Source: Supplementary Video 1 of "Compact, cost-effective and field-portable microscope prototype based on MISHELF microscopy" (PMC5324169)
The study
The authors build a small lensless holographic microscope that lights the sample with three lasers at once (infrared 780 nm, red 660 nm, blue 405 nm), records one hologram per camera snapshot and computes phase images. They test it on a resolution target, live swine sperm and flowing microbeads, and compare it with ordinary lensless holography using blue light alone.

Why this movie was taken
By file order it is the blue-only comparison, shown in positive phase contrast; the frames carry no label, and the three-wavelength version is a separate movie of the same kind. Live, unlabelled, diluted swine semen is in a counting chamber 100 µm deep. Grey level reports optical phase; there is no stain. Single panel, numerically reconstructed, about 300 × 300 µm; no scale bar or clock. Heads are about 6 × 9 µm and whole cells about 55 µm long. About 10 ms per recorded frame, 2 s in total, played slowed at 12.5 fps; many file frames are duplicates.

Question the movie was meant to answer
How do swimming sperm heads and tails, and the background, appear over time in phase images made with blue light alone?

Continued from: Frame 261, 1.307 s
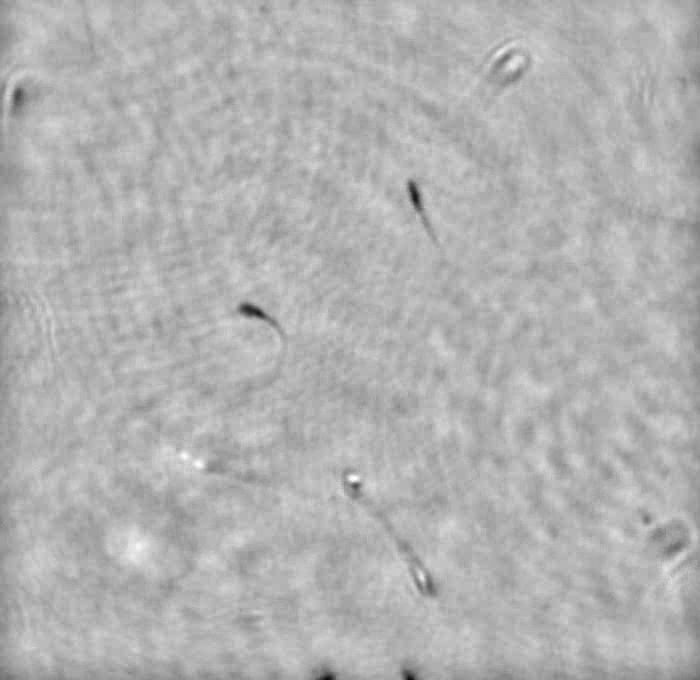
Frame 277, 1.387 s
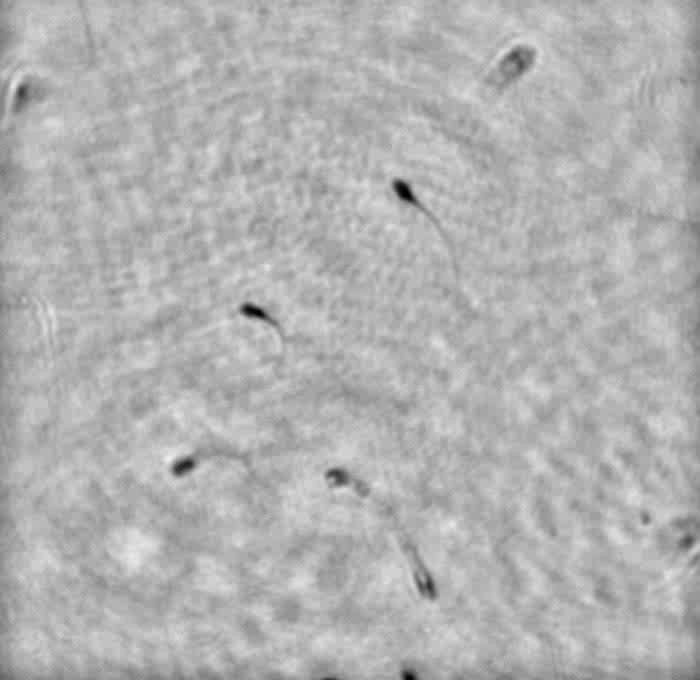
The two clear swimmers roll out of another contrast reversal and then show the beat turning their heads. The right-hand head thins to a broken trace at 1.322-1.332 s while its flagellum stays visible, then is dark by 1.347 s and broad by 1.372 s. It yaws by about 40° in the next 15 ms as its tail takes up a long curve. The lower head goes bright, faint, bright, then dark by 1.347 s, and swings by over 50° between 1.372 and 1.387 s. That brief flicker is too quick for a roll alone; its spacing of about 0.02 s is closer to a beat, so beat-driven rocking near the edge-on angle could tip the phase back and forth, though reconstruction may contribute. Side-to-side swing hides most forward gain.

The flickering object, compact until 1.347 s, shifts about 7 µm and opens into a dark lobe with a trailing spot, while the elongated head stays fixed. The pair spans roughly 65-70 µm end to end, more than one sperm, so my coiled-flagellum reading weakens; two overlapping or attached cells, one still active, now look more probable. The hooked cell stays put.

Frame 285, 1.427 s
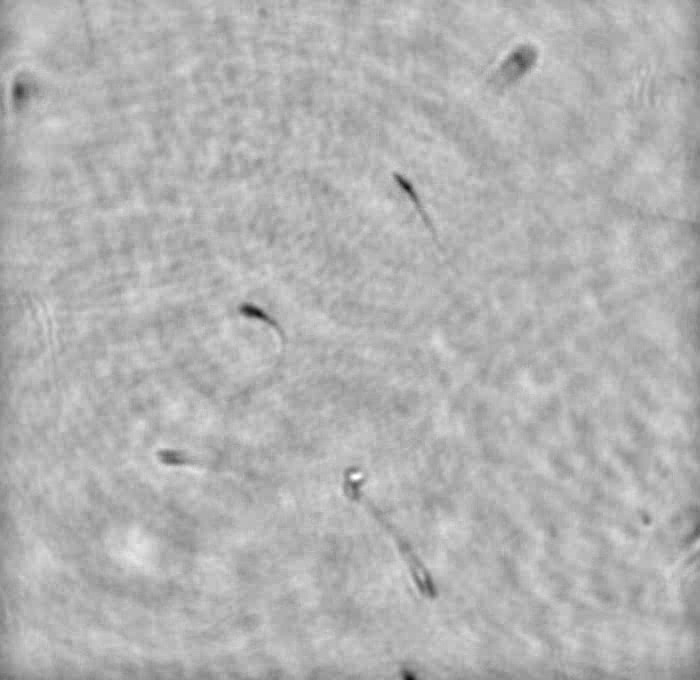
Each clear swimmer completes roughly one flagellar beat, and its head swings out and back with it. The lower swimmer's head turns by some 50° by 1.402 s and returns by 1.422 s, as its tail goes from arched to nearly straight and back. This ~0.035 s cycle supports a beat near 30 per second. Comparing matching head angles removes the swing: the lower cell gains about 3-4 µm, the right-hand cell only about 1-2 µm.

Both heads then narrow abruptly by 1.427 s, the lower one into pale streaks. Edge-on rolling fits, but the shared timing leaves a reconstruction contribution possible.

The flickering lobe swings about 7 µm back and turns bright-centred, again joined by a line to the fixed elongated head. This return revives my reading of one tethered sperm with a beating, bent or coiled tail end, though attached cells remain possible.

The hooked cell's distal arc is now traceable for much of a tail's length and holds its curve, supporting a stiff, curled flagellum.

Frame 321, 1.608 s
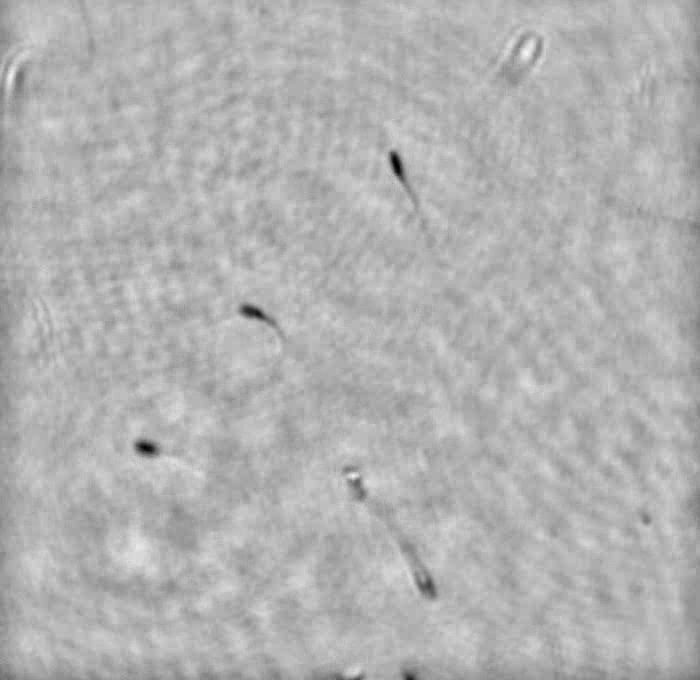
The two clear swimmers each roll through another edge-on view at slightly different times while advancing in 0.18 s by about 9 µm (right-hand cell, near 50 µm/s) and 13 µm (lower cell, near 70 µm/s). The right-hand head thins at 1.457 s, broadens at 1.487-1.518 s, narrows, then turns bright at 1.578 s, keeping its rhythm of about 0.12-0.13 s. The lower head is already bright at 1.457 s and a faint outline at 1.548 s, while the right-hand head is still dark. At 1.608 s both are dark while the upper blurred swimmer is bright-centred, so separate rolls fit better than one shared flip.

The object tied to the elongated head swings right across its connecting thread at 1.447-1.477 s, opening into two parallel strands, and is back in line with it by 1.50 s. It then goes on swinging out and back about every 0.08 s. This favours one tethered sperm whose folded distal tail still beats, near 12 per second, though a second attached cell remains possible. The elongated head keeps its place but its pale core has turned dark, so it has probably rolled slowly or changed depth.

The hooked cell stays fixed, its distal arc only fading into background. A flickering head, probably another swimmer, moves in along the lower margin.

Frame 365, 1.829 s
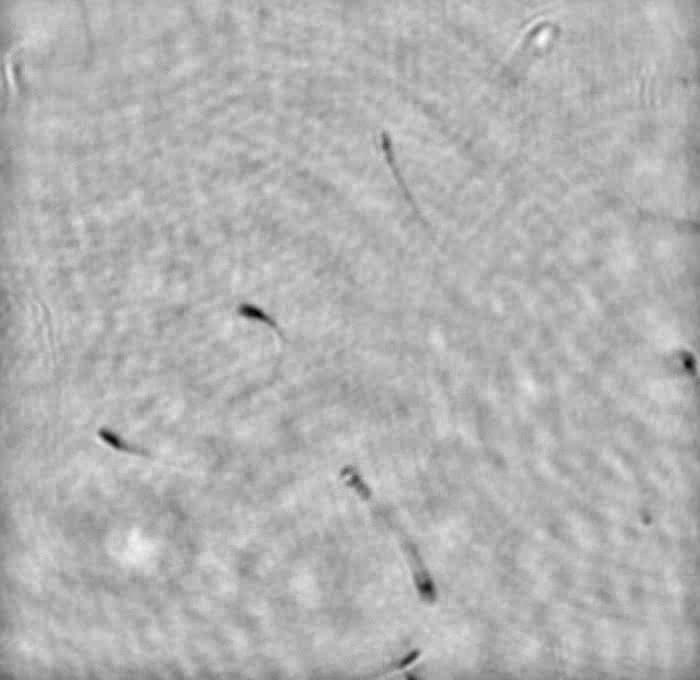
The right-hand swimmer gives the clearest evidence yet that head fading is not loss of focus. At 1.829 s its head is reduced to a thin trace while its flagellum can be followed for about 40 µm, most of its length, so the tail lies near the reconstructed plane and an edge-on roll remains more probable. The lower swimmer's head breaks into pale streaks at 1.683 s while the right-hand head is dark, and their states are swapped at 1.829 s, again indicating separate rolls. They advance about 10 and 15 µm in 0.22 s, near 50 and 70 µm/s.

The flickering head at the lower margin is confirmed as a swimmer: it travels about 25 µm in steady steps, near 110 µm/s, trailing its flagellum past a stationary dark object. Another flickering head, probably a sperm, appears at the right margin.

The tethered object keeps swinging between a strand in line with its thread and a compact form turned across it, about every 0.08 s, beside a fixed elongated head. The hooked cell's arc is unmoved.

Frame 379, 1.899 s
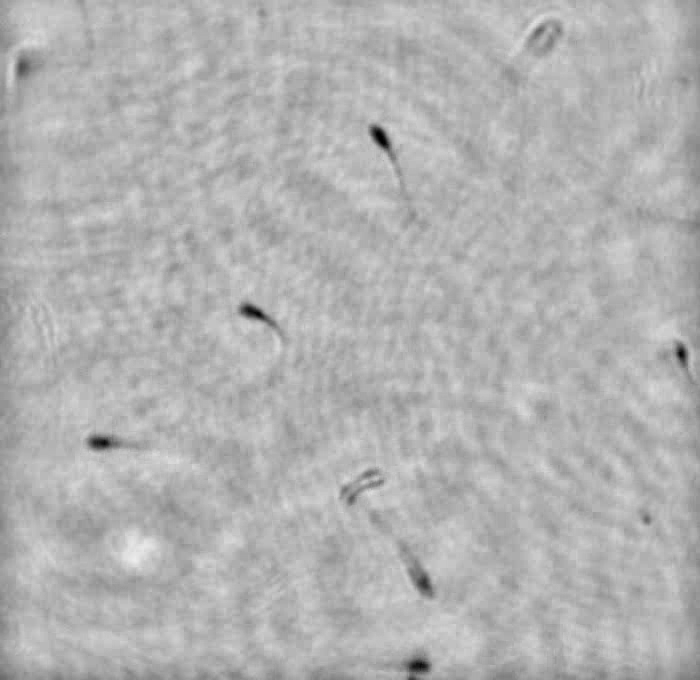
The tethered object makes another wide swing, which again shows a flexing tail moving it. Lying in line with its connecting thread until 1.839 s, it stands across it by 1.874 s and has turned by nearly a right angle at 1.899 s, opening into two parallel strands about 20 µm long, much as at 1.457 s. That is too long for a 9 µm head, so a folded distal flagellum, still driven by dynein, is more probable, though defocus could also double a single strand. The elongated head barely moves, so the beat does not propel the cell.

The right-hand swimmer's head goes thin, dark, faint and dark again by 1.864 s, then broadens. That flicker is too quick for a roll alone; it recurs at about 0.02 s, so beat-driven rocking near the edge-on angle is possible, with or without a reconstruction effect. The lower swimmer keeps a dark head that tilts to and fro. They gain roughly 3 and 4 µm.

The right-margin cell moves about 5 µm head-first, now trailing a tail, which confirms a swimming sperm. The hooked cell is unchanged.

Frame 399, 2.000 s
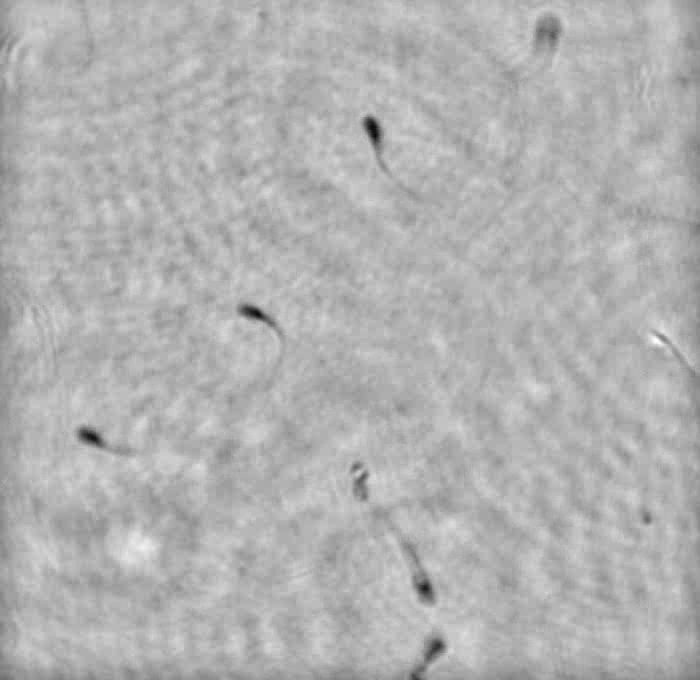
The right-margin sperm shows its beat plainly: its head swings back and forth about every 0.03 s while the cell advances roughly 10-12 µm. This gives a third cell with a probable beat near 30 per second, although sampling is only about two frames per swing. At 2.000 s its head turns bright while its flagellum stays dark, probably from edge-on phase wrapping.

The two clear swimmers roll on separately, each gaining about 4-5 µm. The lower one's head is broken from 1.910 s, a pale outline at 1.930-1.950 s and dark by 1.965 s; the right-hand one thins at 1.935 s and broadens only by 1.990-2.000 s. A lower-margin sperm advances about 10 µm, its head thinning, then broadening and turning.

The tethered object swings back toward its connecting thread and compacts by 1.950 s, as the elongated head tilts slightly. That return favours a beating, folded tail over continuous rotation. The hooked cell is unchanged: blue light follows heads well, but rolling heads invert and distal tails remain only intermittently traceable.

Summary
Boar sperm swim by dynein-driven flagellar bends. Viscosity stops coasting, so a cell advances only while its tail beats. From 0 to 2.0 s the two cells followed longest swam head-first at average speeds near 50 µm/s (the right-hand cell) and 70 µm/s (the cell below centre). A third sharp swimmer left the field by about 0.73 s. Blurred cells also advanced, probably at other depths. A swimmer near 100 µm/s came in along the lower margin from about 1.5 s, and another entered from the right margin at about 1.64 s.

The two clear swimmers' heads narrowed, faded or turned bright, then darkened again, roughly every 0.10-0.15 s. This is probably rolling, which turns the flattened head edge-on and wraps its phase. The two faded nearly in step, but blurred swimmers faded to other rhythms (about 0.24 s in one, 0.11 s in another) and the hooked cell stayed dark, so one shared reconstruction effect is unlikely. The heads also swung about every 0.03 s as the tail bent (1.39-1.43 s), suggesting a beat near 30 per second.

The hooked cell never advanced. An elongated cell also stayed in place, while a flexing object apparently joined to it swung about every 0.08 s (widest at 1.45-1.48 and 1.87-1.92 s), probably its folded tail.

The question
The movie answers partly. Heads near the reconstructed plane are easy to follow and dark when face-on (0.000, 1.387, 2.000 s), but they thin, fade or turn bright during probable rolls (the right-hand swimmer at 1.055 s, the right-margin cell at 2.000 s). Out-of-plane heads look blurred or ringed (0.000, 0.623 s).

Proximal tails are usually traceable. Distal tails come and go, and only occasionally can most of a flagellum be followed (1.387, 1.829 s). The background stays mottled, with changing texture and fixed marks and fringes, and it hides thin tails. A companion movie of the same cells, apparently the three-wavelength version, has a smoother background and a more complete hooked tail. The same heads fade there at the same times, so fading is not peculiar to blue-only reconstruction, although the right-hand head seldom turns brighter than background in it.

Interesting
1. *Roll and beat rates.* The right-hand cell fades about every 0.13 s. Its head leans alternately to one side and the other at successive fades, as expected for two opposite edge-on views per turn, so it rolls about four times per second, against perhaps 30 beats. Out-of-plane beating could drive this roll. In bull sperm, progressive cells roll, and rolling lets an asymmetric beat carry a cell forward (PMC8387022). I am fairly sure of the roll and its rate, less sure of the beat, because sampling is coarse. Unwrapped phase at several hundred frames per second, with three-dimensional tail tracking, would test both.

2. *Beating without progress.* The object joined to the elongated cell flexes about 12 times per second while that cell's head stays put. A folded or coiled distal flagellum may keep its motors working but waste their thrust. I am confident it is active, but two attached sperm remain possible. High-resolution imaging with a membrane stain would separate these.

3. *A fixed hook.* The hooked cell keeps its bend for 2 s. ATP loss, structural damage or adhesion could explain this. I am confident that it does not progress, but not of the cause. Viability staining, gentle flow and ATP reactivation after demembranation would help.

